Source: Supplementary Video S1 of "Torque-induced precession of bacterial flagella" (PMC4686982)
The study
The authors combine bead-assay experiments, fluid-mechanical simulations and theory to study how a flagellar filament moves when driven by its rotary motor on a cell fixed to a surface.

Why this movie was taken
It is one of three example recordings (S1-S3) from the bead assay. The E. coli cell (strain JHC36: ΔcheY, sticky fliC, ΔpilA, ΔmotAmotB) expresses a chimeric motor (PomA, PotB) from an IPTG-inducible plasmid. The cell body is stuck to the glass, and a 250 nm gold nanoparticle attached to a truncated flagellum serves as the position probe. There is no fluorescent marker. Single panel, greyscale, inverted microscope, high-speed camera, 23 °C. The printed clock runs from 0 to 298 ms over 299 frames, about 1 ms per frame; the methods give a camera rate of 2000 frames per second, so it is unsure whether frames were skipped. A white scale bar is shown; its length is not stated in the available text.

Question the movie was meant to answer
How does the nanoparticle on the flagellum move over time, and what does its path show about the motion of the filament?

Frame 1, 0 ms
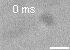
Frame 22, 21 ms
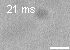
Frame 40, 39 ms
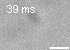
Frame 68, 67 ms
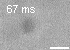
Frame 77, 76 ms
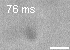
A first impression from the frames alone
Shared sense of spin and swing may separate hook-transmitted torque from rolling on the glass. Seen: the large loop runs counterclockwise in this view, and the particle's long axis turns mostly the same way. Inference from geometry: if extra drag on the glass-facing side made the filament roll, a filament pointing away from the glass should swing opposite to its apparent spin, and only one pointing down toward the glass would share the sense. Motor torque passed through a bent hook, with the filament pointing outward, gives a shared sense without any wall. If the filament points away from the glass, the result argues against wall rolling as the main drive, although the summary supposed that nearby glass increased the effect. The particle passing over the cell end hints that it is high there, but its height is not measured.

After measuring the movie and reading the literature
Filament spins and swings the same way
In all three recordings the bacterial flagellum spins and swings in the same direction, as expected if a bent hook passes on the motor's torque (the source paper's own explanation), but direction alone cannot rule out rolling on the glass unless the flagellum is known to point away from it.

The limits come first. Particle height, image mirroring and filament direction in S1 are not measured, and there is no recording without a wall. What follows about cause is inference.

A flagellar filament on a fixed cell can do two things at once: spin about its own axis and swing round the motor axis. The first reader saw both happen in the same direction and asked whether that favours torque passed through the hook over rolling on the glass.

The observation is right, in 3 of 3 movies, one cell each. The S1 particle makes two counterclockwise loops. Its long axis gives two counterclockwise lines far above shuffled data, which independently count 38.6 spin turns. That agreement rules out a sense reversed by slow sampling, and the sense holds in 5 of 5 blocks. In S2 and S3 the small epicycles also share the loop's sense; the margin is smaller, 7.3 and 4.0 times, and S3's weakest block is only 2.0.

The printed clock of S1 appears slow by two: the paper's plot gives about 13 Hz for the loop, the clock 6.8 Hz. Corrected, spin is about 280-290 Hz and revolution about 13.6 Hz, like Table S1 case 4. The figure legend's 170 Hz disagrees; my centroid trace shows neither value clearly.

The favoured mechanism is the paper's own. It calls the hook a torque diverter like a universal joint, gives both rotations the motor's sign, and draws an upward filament. The wall explains only the slow tilting.

Does sense separate the two causes? Only if the filament points away from the glass. In a simple drag model an upward filament driven along its own axis near a wall swings the opposite way, weakly, while hook-transmitted torque gives a shared sense with or without the wall. A downward filament touching the glass can roll with a shared sense, at ratios of 0.017-0.19 that include the measured 0.048. The reader said as much, so the test needs the height.

The paper supplies height only as a summary: tilt 12.1 +/- 3.3 degrees, outward. S1 turns counterclockwise in view and S2 and S3 clockwise, although a cheY-deleted motor should have one sense. Different image flips could explain this, as could a different filament direction in S1.

I conclude that the shared sense is real and repeats, that hook-transmitted torque is likely, and that this explanation is already in the source paper. The signed comparison and timing correction are small additions.

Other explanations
1. Rolling on glass as the main drive. Upward filament: wall drag alone gave the opposite sense in every case, ratio 0.0005-0.0027, so this form is disfavoured. Downward filament touching the glass: shared sense and a ratio that can match, so sense alone does not exclude it. Against it: the reported outward tilt of 12.1 +/- 3.3 degrees. About 0.06 for S1.

2. Downward filament in S1, still hook-driven. For: S1 turns counterclockwise in view, S2 and S3 clockwise, although a cheY-deleted motor should have one sense (established knowledge). Against: S1 is bright-field-like, S2 and S3 dark-background, so different image flips are plausible; reported tilts are outward. A short filament of 0.6-0.9 micron pointing down is geometrically possible. About 0.06.

3. Aliased roll: excluded by agreement of two lines in S1. Below 0.02.

4. Blur or fit noise: loop motion is about 0.5 px per frame; shuffled data lack the lines. Below 0.02.

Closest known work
PMC4686982 (source; opened): same mechanism and geometry. Left as new: the signed check in 3 movies and the timing correction.
PMC9133114 (dynamic stiffening of the hook, 2022; opened at passages): nearest other paper. It cites the source for small beads or long tethers being free to spin about the tilted axis, and says a large bead hindered by the surface cannot. No spin-swing sense test in the passages read.
PMC6534597 (archaellum torque; opened at passages): 3D bead height tracking, the method that would settle S1; no precession passage returned.
Vogel and Stark, cited by the source as describing precession briefly, was not found and not opened.

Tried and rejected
Elliptical fits of S2 and S3 failed because those movies show bright particles on dark; replaced by intensity centroids. A centroid line for S1's spin was not clearly found. Height from S1's particle darkness was tried: amplitude falls at loop angles 150-210 degrees, where the particle overlaps the cell and nears the clock, so no height was read. No exact repeated frames in any movie. Models: wall drag and glass contact; both are crude, with parameters not fitted to these cells. The first version of this report called contact rolling unmodelled and said a downward filament could not fit; both statements are corrected here.

